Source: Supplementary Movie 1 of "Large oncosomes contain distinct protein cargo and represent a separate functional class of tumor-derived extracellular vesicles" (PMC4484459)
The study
The authors compare large and nano-sized extracellular vesicles collected from cultured human DU145 prostate cancer cells in which the cytoskeletal regulator DIAPH3 is stably silenced by shRNA. They examine the protein content of the vesicles and their effects on other cells.

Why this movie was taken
It is part of the basic description of the DIAPH3-silenced cells used as the vesicle source. The living cells over-express RFP-tubulin (red), which labels tubulin; there is no separate membrane or nuclear marker. Single panel, one field, spinning disc confocal, 20x objective according to the methods. No control panel is shown. The printed clock runs from 0 to about 18 h 45 min over 76 frames, about 15 min apart if evenly spaced. Scale bar 25 µm.

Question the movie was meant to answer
How do the shape and edges of DIAPH3-silenced cells behave over many hours in culture?

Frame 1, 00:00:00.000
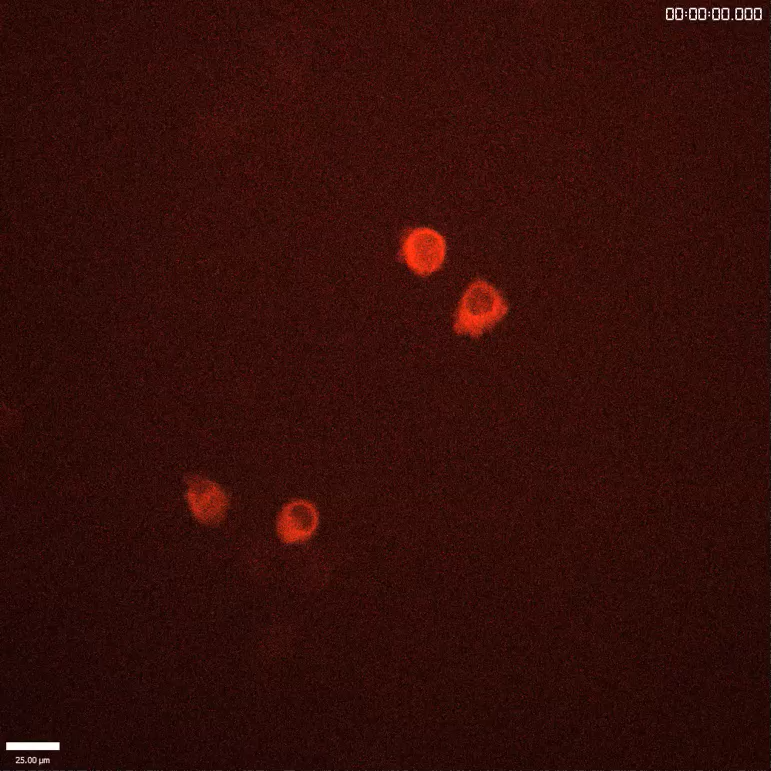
These are human DU145 prostate cancer cells stably depleted of DIAPH3, a Rho-regulated formin that normally nucleates and elongates unbranched actin filaments and helps stabilise microtubules. In other work, its loss pushes cancer cells toward an amoeboid state with membrane blebbing and more vesicle shedding; blebs are pressure-driven, form where the cortex gives way or detaches, and some are released as large vesicles. DIAPH3-silenced DU145 cells also had shorter, less stable microtubules and pulled more weakly on their substrate (PMC4503992), so blebbing here need not mean stronger contraction. The movie asks whether such edge behaviour persists over many hours. RFP-tubulin reports microtubules plus soluble tubulin, so it outlines the cytoplasm; protrusions with little tubulin could go unseen, and without a control panel no behaviour can be assigned to DIAPH3 loss from this movie alone.

At the start, four well-labelled cells sit apart as two loose pairs, each cell compact and only about 18–25 µm across, without long extensions. Two cells exclude tubulin from a round, off-centre nucleus, leaving most cytoplasm on one side; in one of these, the cytoplasm-rich side has a lumpy edge, possibly early blebs or short protrusions. The uppermost cell is nearly round, and tubulin fills it without a clear nuclear gap, which could reflect mitotic rounding or simply the focal plane. A fainter neighbour in the lower pair tapers at one end. Single microtubules are not resolved, and one frame cannot separate stable amoeboid rounding from recent plating.

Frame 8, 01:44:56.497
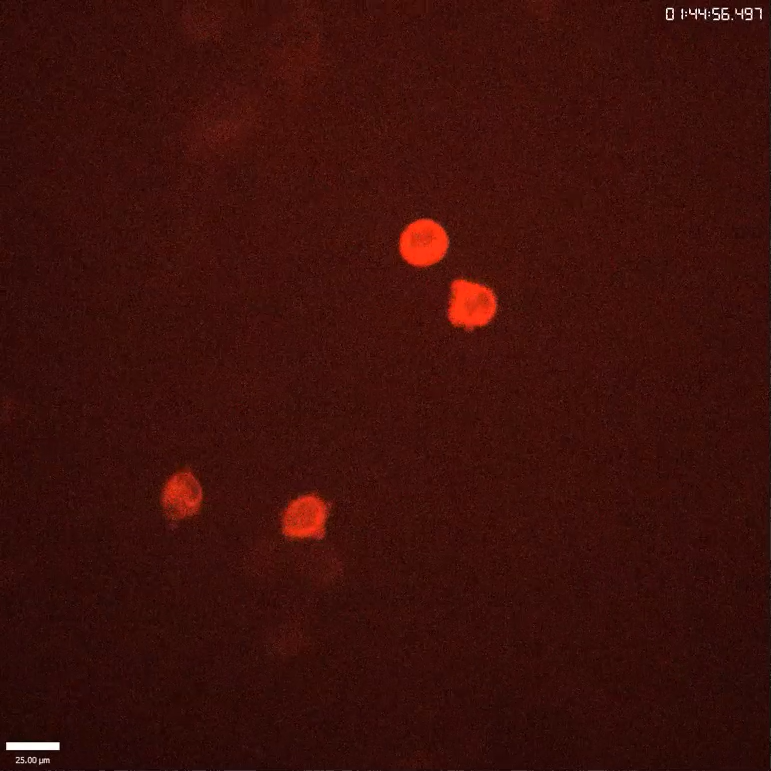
Three of the four cells keep rebuilding their edges without spreading or elongating, which fits a contractile cortex that repeatedly gives way in new places. The lower pair's right-hand cell shows this best: it points out on one side, then on two, is nearly smooth at about 1 h 15 min, then grows blunt corners again. Tubulin-containing cytoplasm enters these bulges, as expected for pressure-driven blebs. In other cells, blebs swell and retract within minutes, so 15-min sampling probably catches different ones each time and cannot exclude short actin-driven protrusions. Its left-hand neighbour shifts about 12 µm, while the others barely move; no shed vesicle is identifiable.

The uppermost cell instead becomes a smooth sphere by 1 h and stays so, with a faint tubulin-poor patch inside. Mitotic rounding is plausible, with chromosomes excluding tubulin, but no spindle is resolved and loss of adhesion remains possible. Since the background brightens too, the stronger signal need not mean more tubulin.

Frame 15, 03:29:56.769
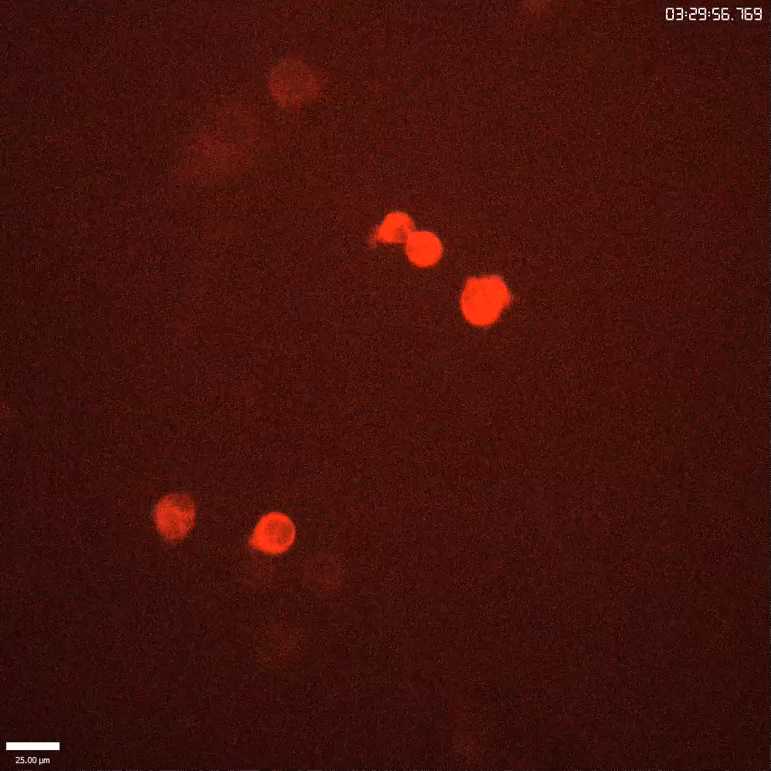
The uppermost cell most likely completes mitosis and divides, so mitotic rounding now explains its smooth spherical phase better than loss of adhesion. At about 2 h its tubulin is brightest centrally, as a spindle seen nearly end-on might appear, though focus could contribute. By 2 h 30 min a smaller bright body overlaps a fainter one, and by 3 h 15 min two touching cells are visible. The brighter one is about 17 µm wide, against 23 µm before, close to the halving of volume expected in division. The daughters probably started at different heights, hiding the furrow. The second already has a ragged edge, suggesting it resumes protruding on leaving mitosis.

The neighbouring cell stays rounded while its small bulges change position. The lower pair's right-hand cell shifts about 16 µm toward its companion, mostly after 2 h 30 min, and ends with a blunt bulge on its advancing side. Amoeboid movement is possible, but so is drift of a weakly attached cell. No vesicle release is identifiable.

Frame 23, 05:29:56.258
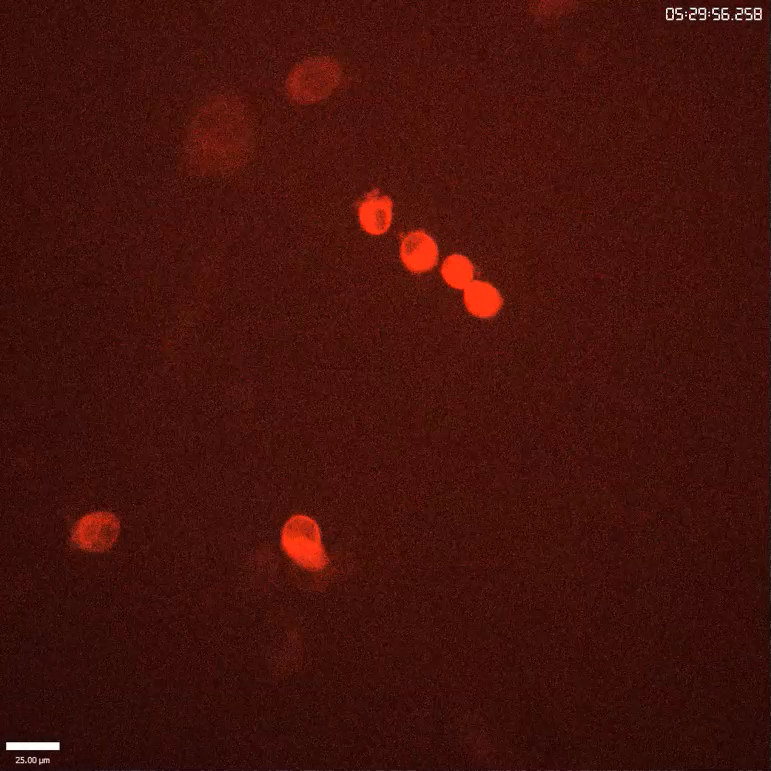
The neighbouring cell of the upper pair now divides as well. It loses its shifting bulges, becomes a smooth sphere about 22 µm wide by 4 h 30 min, and is two touching cells between 4 h 45 min and 5 h 15 min. The daughters measure about 15 and 18 µm, roughly conserving volume. The edge is irregular just after the split, then smooth again, so protrusion apparently stops in mitosis and resumes briefly around its end.

The first two daughters support the earlier division reading: each now has a tubulin-poor area, probably a re-formed nucleus, and they separate by 5 h 15 min. The outer one carries small bulges on the side away from its sister.

In the lower pair, the left-hand cell travels steadily about 38 µm away while staying compact. Its companion reverses course late, toward a broad tubulin-rich lobe, with its nucleus behind. These opposing paths rule out whole-field drift and favour amoeboid migration, though weak attachment remains possible. No vesicle release is identifiable.

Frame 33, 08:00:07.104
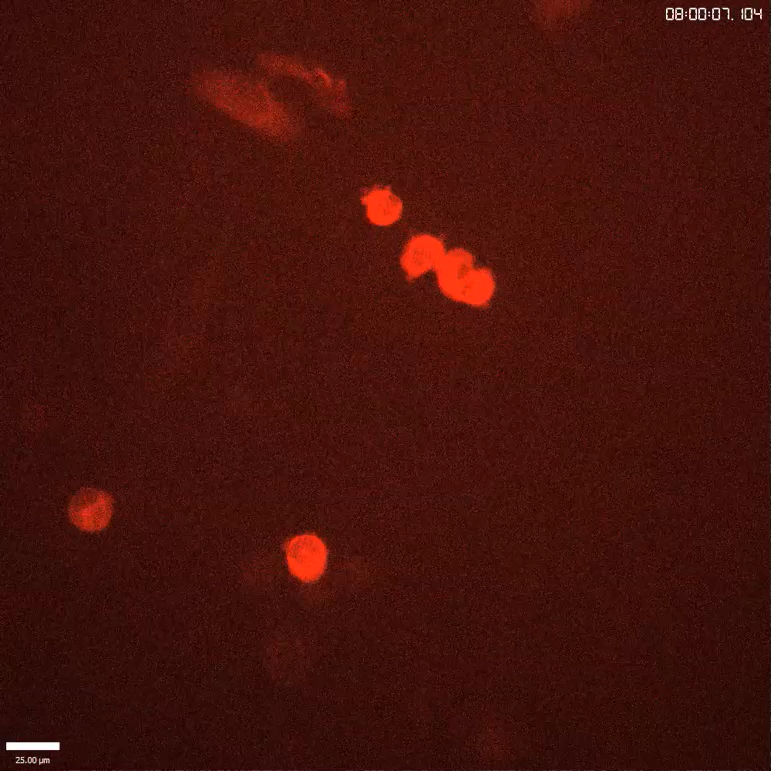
All four daughter cells are now back to remodelling their edges in interphase while staying round, and a cell outside the focal plane divides. The outermost daughter shows the remodelling best: its tubulin-containing bulges sit on one side, then another, and merge into a point at 7 h 15 min before that side smooths within 15 min, as expected if the cortex gives way locally and then re-forms. The second division's daughters stay mostly smooth until about 6 h 15 min and are ragged from 6 h 45 min, so the earlier idea that protrusion resumes right after the split needs softening: sustained activity took over an hour. They remain pressed together, possibly through incomplete separation or adhesion.

In the lower pair, the broad lobe is withdrawn by 6 h and both cells move only about 10 µm, so migration here is intermittent.

One faint, out-of-focus cell is round with a tubulin-poor centre until 7 h, then concentrates tubulin centrally at 7 h 15 min to 7 h 30 min, probably in a spindle. By 7 h 45 min it is two ragged lobes, about 50 µm overall, joined by a bright tubulin strand, which fits late mitosis and a microtubule-packed bridge. Its neighbour instead tapers to roughly 50–60 µm without dividing. Compact rounding is therefore not obligatory in this culture; that cell may simply be better attached in another plane. No vesicle release is identifiable.

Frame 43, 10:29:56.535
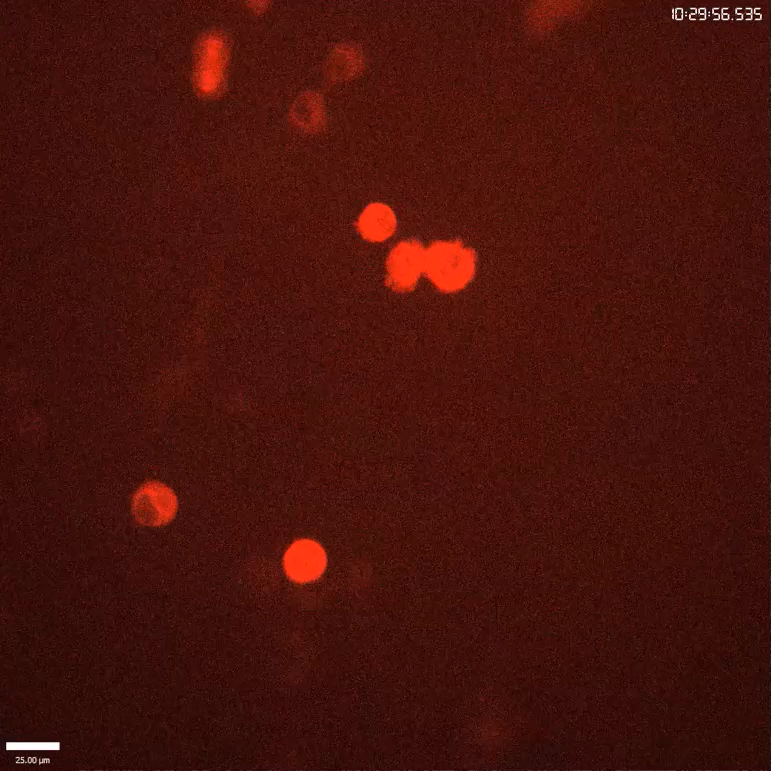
A second out-of-focus cell enters division, and one earlier division appears to undo itself. The second division's daughters, each with its own tubulin-poor area at 8 h, lose their boundary by 8 h 15 min. They then form one outline that still holds two tubulin-poor areas and remains one bulging body, about 26 µm wide at the end. That is clearly wider than either daughter (16–19 µm) and about the size of their mother, so furrow regression into a binucleate cell fits better than one daughter lying over the other; without a membrane marker, two flattened cells pressed together are not excluded. In other cells, losing DIAPH3 (mDia2) impairs the contractile ring and produces multinucleate cells (PMC8102060).

The faint elongated cell rounds up between 8 h 45 min and 9 h 15 min, concentrates tubulin centrally by 10 h, probably in a spindle, and becomes a 33 µm body with two bright regions, consistent with anaphase or telophase. The neighbouring faint daughters round up by 8 h 30 min, stay linked by a tubulin-containing strand until about 10 h, and end with tubulin-poor centres.

The lower left-hand cell travels back about 30 µm, remaining compact. Its companion and the outermost daughter bulge until at least 10 h, then become smooth; that may be a pause or mitotic entry. No vesicle release is identifiable.

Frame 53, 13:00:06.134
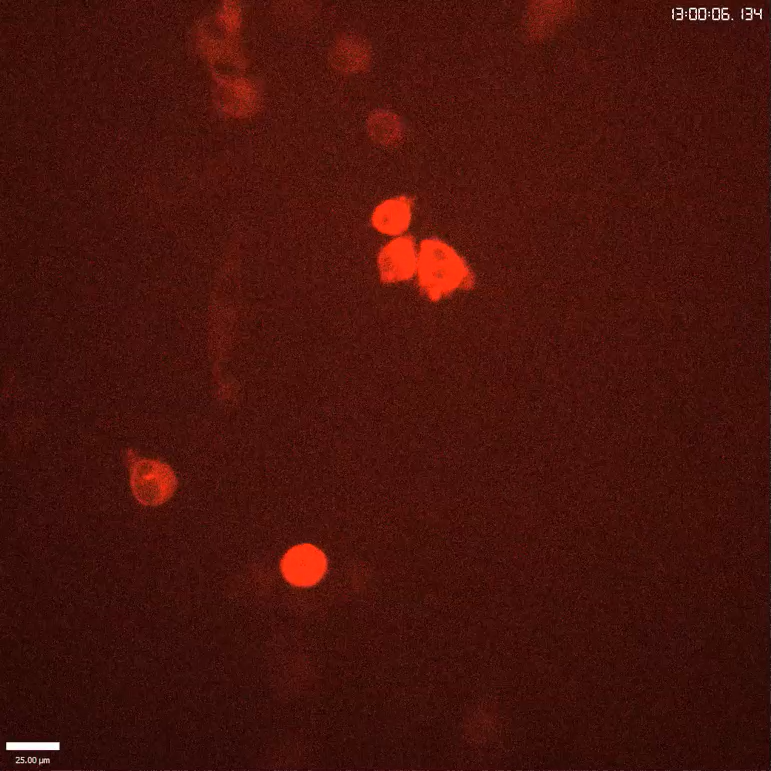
The faint cell in division completes cytokinesis. By 11 h it is two rounded daughters meeting at a narrow, tubulin-bright junction, probably the microtubule-packed intercellular bridge, and from 11 h 15 min the pair becomes irregular and spreads. Another out-of-focus cell straightens to roughly 60 µm long, and its end meets a smaller faint body by about 12 h 15 min, further evidence that compact rounding is not universal here.

The fused second-division daughters stay a single body, about 26–28 µm across, with two separate tubulin-poor areas from 10 h 45 min to the end. This strengthens the furrow-regression reading, since two nuclei would exclude tubulin this way, but vacuoles or one lobed nucleus are not ruled out.

The outermost daughter bulges again by 11 h, so its smoothness was a pause, not mitotic entry; it then comes into contact with its sister. The lower right-hand cell remains almost smooth without dividing, which could be delayed mitosis or simply a quiet cortex. Its left-hand companion keeps a bright tubulin focus beside its nucleus, probably the centrosomal region, and ends with a narrow bulge still attached. No vesicle release is identifiable.

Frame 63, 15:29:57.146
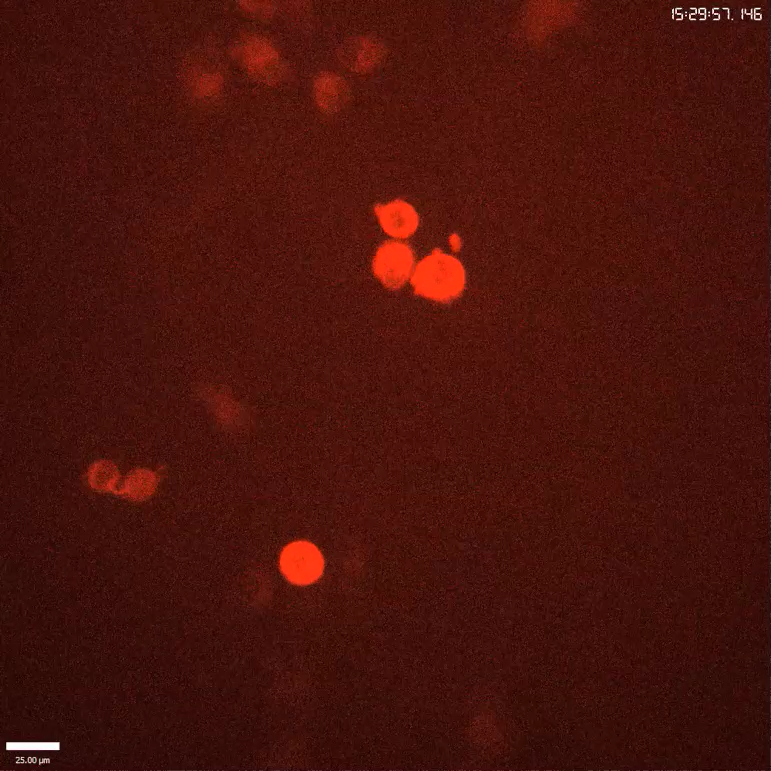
A tubulin-containing piece roughly 6 by 9 µm appears a few micrometres from the bulging body formed by the fused second-division daughters at 15 h 30 min, the first plausible large-vesicle shedding here. The body repeatedly raises knobs on that side, at 13 h 45 min to 14 h and again at 15 h. However, neither knob nor free piece is visible at 15 h 15 min, so the detachment itself was not caught: a bleb may have pinched off and moved briefly out of focus, or the knob may have retracted and the piece come from elsewhere. Apoptotic fragmentation is also possible, though the body looks intact.

The lower left-hand cell divides. Its bright tubulin focus was probably centrosomal before mitosis; tubulin concentrates centrally from 14 h to 14 h 30 min, probably in a spindle, and two linked, ragged lobes appear by 14 h 45 min. The pair turns about 90° within 15 min, suggesting weak attachment, then rounds into 15–17 µm daughters with re-forming nuclei, still joined by a narrow connection. Its companion briefly bulges without dividing, so its smooth phase was probably a quiet cortex rather than mitosis.

The long faint cell draws in between 14 h 15 min and 14 h 30 min, leaving a body under 40 µm long together with the small one at its end, so individual cells can switch from elongated to compact.

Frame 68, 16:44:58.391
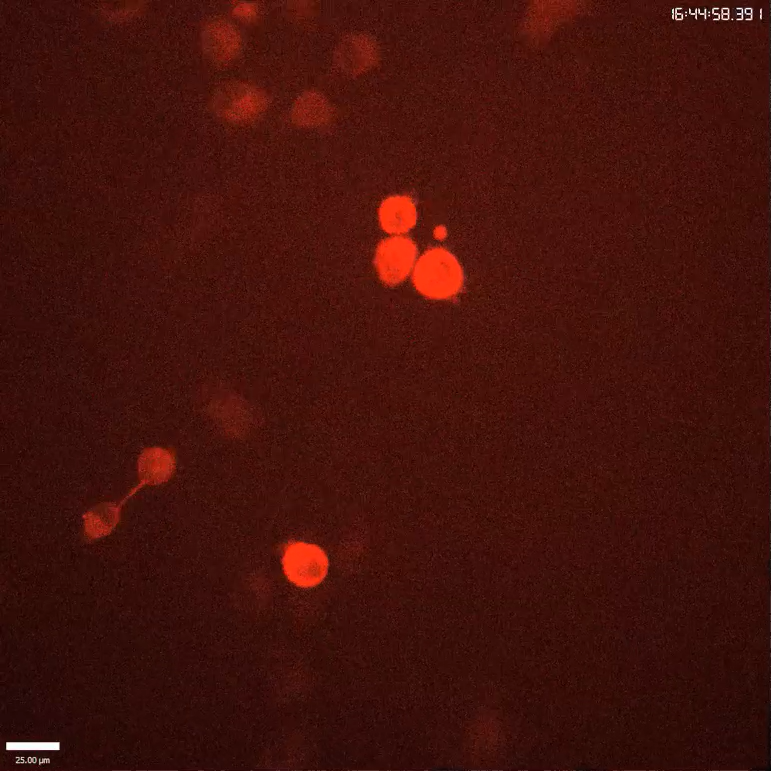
The lower left-hand daughters are now pulling apart while still joined, showing that physical separation lags well behind furrowing. Their centres stay about 18–23 µm apart until 16 h 30 min, when each daughter has points on the side away from its sister; 15 min later they are about 37 µm apart, linked by a straight, tubulin-containing strand about 17 µm long. This is probably the intercellular bridge with its microtubule bundle, under tension. In other cells, daughters crawling apart help break the bridge, but no break is seen here.

The fragment beside the fused body rounds into a sphere about 7 µm wide, within the 1–10 µm range reported for large oncosomes (PMC6639931). It touches the body at 15 h 45 min, then stays a few micrometres away, so a hidden tether remains possible, and its origin is still unproven. The body stays intact and keeps forming small bulges, making apoptosis less likely.

The lower right-hand cell ends its smooth phase: it bulges at a different place at 16 h, 16 h 15 min and 16 h 30 min, the last bulge being broad and mostly retracted by 16 h 45 min. Its off-centre tubulin-poor nucleus fits interphase.

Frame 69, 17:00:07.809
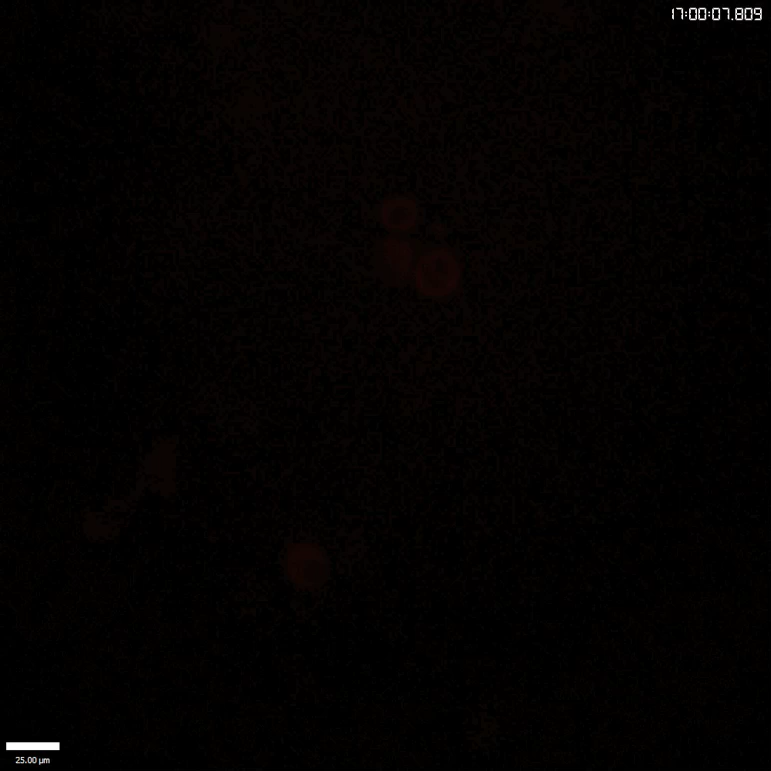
No biological change is clear in this interval. Signal falls almost to nothing in every cell and in the background at once, so this is a lapse in illumination or detection, not loss of tubulin or death.

The cells that remain detectable hold their positions. The fragment is only just visible at its earlier place, a few micrometres from the fused body, which shows neither re-fusion nor drift. The lower left-hand daughters stay roughly 37–40 µm apart with patchy tubulin signal between them, so the bridge probably persists, although a break could be missed. The upper of these daughters looks elongated, but the weak signal cannot establish spreading.

The lower right-hand cell keeps its off-centre tubulin-poor nucleus and shows no obvious bulge. One first-division daughter and the fused body show tubulin around a poorer interior, as expected for interphase cytoplasm surrounding nuclei. Two separate nuclei are not clearly resolved in the fused body, so this frame does not test furrow regression.

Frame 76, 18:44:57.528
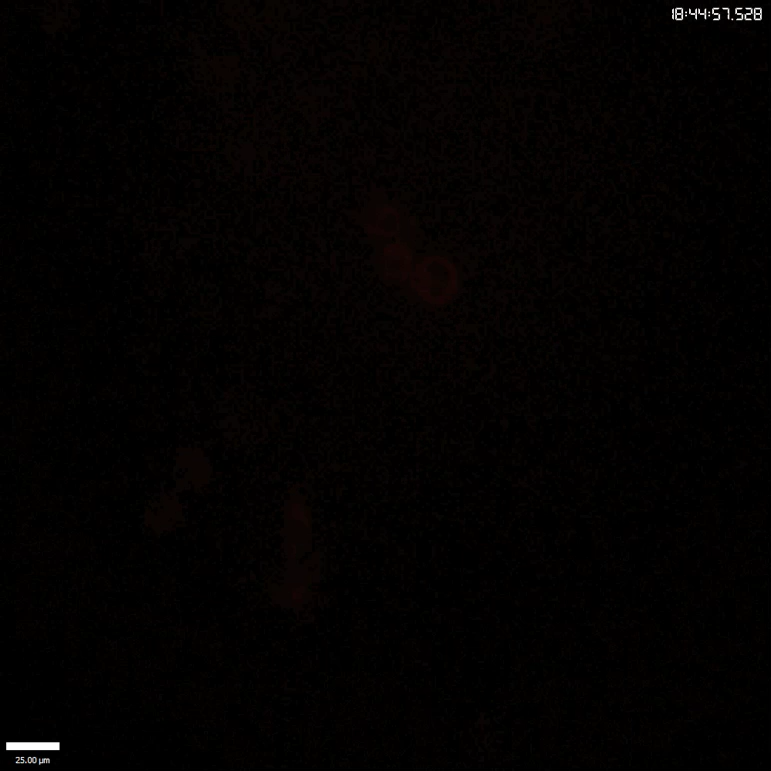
The lower right-hand cell most likely enters mitosis and begins to divide. At 17 h 15 min it still has a nucleus, with a bright tubulin focus beside it, probably centrosomal. By 17 h 30 min the nuclear gap is gone and tubulin concentrates centrally for two frames, as in a spindle. At 18 h the cell is two lobes, about 47 µm overall, with a waist between them and a bright tubulin strand along the axis. The lower left-hand cell divided with the same order and pace. From 18 h 15 min the body is 60–65 µm long and ragged, with a flared end at 18 h 30 min; at the end tubulin is bright near both ends. Daughters pulling apart would explain this, but the weak signal does not show a finished furrow, and spreading may contribute.

The lower left-hand daughters draw back from about 38 to 26 µm apart while shifting toward this cell. A still-intact bridge recoiling would explain this, so their earlier separation was not steady progress to abscission.

The fused body stays round and shows two clear tubulin-poor areas by 18 h 30 min, further support for two nuclei. The fragment shifts about 7 µm toward the upper first-division daughter at 18 h while the fused body stays put, which argues against a short tether; afterwards it cannot be told apart from that daughter's edge. Compact, bulging, dividing and elongated cells coexist at the end.

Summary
DIAPH3 is a formin that builds straight actin filaments and helps stabilise microtubules. Without it, a weakened cortex would be expected to give way to internal pressure and bleb. The labelled cells here stay mostly compact, and tubulin-containing bulges repeatedly form, move and retract between 15-min frames.

Mitosis interrupts this activity: cells become smooth and round, divide, then resume bulging. The upper pair divides at about 2–3 h and 4.5–5.25 h, out-of-focus cells by about 7.75 and 11 h, the lower left-hand cell at about 14–15 h, and the lower right-hand cell most likely from 17.5 h, with two lobes at 18 h. The second division's daughters merge into one outline by 8.25 h, probably through furrow regression. A 7 µm fragment appears beside that body at 15.5 h, possibly a large vesicle.

The lower left-hand cell also travels tens of micrometres while compact, and its daughters later stretch a tubulin-containing bridge (16 h 45 min).

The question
The movie answers this partly. It clearly shows that these cells usually stay round for hours without spreading, while their edges keep changing: compare 0 h, 5 h 30 min and 10 h 30 min, when the fused body and its neighbour are ragged but two other cells are smooth. Bulging is therefore intermittent and differs between cells. Rounding is not fixed either, since some out-of-focus cells taper to 50–60 µm and one later draws in again.

The movie does not show that DIAPH3 loss causes this, because there is no control; in other work, parental DU145 cells bleb little unless given EGF (PMC6639931). Sampling every 15 min cannot follow single blebs, tubulin does not mark membrane, and low signal from 17 h limits the ending. Vesicle shedding rests on one candidate (16 h 45 min), whose release was not caught: 15 min before it appeared, neither it nor a knob on the body was visible.

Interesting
Cytokinesis may fail in one cell (8.25 h onward). The merged body is about 26 µm wide, against 16–19 µm for each daughter, and repeatedly shows two tubulin-poor areas, suggesting a binucleate cell. DIAPH3 loss makes cells multinucleate elsewhere (PMC8102060), though one cell line did so only at high temperature (PMC7696919), and the other in-focus cells here divided or began to. Confidence is fairly good, short of a membrane marker. Membrane and histone markers, a control and shRNA-resistant DIAPH3 rescue would test it.

The one fragment lies beside this probably binucleate cell. Failed division might favour large-vesicle release, but with one event of uncertain origin this is a guess. Counting shedding from mononucleate and binucleate cells, with a membrane marker, faster sampling in depth and an apoptosis reporter, would test it.

The lower left-hand daughters stay joined for hours, separating to about 38 µm, then drawing back to about 26 µm by 18 h 45 min. A persistent, elastic bridge could mean delayed abscission or too little traction to break it; silenced DU145 cells do pull more weakly (PMC4503992). I am fairly sure the bridge exists at 16 h 45 min, but not that it survives to the end. Midbody and ESCRT-III markers, together with more adhesive substrates, would separate these explanations.

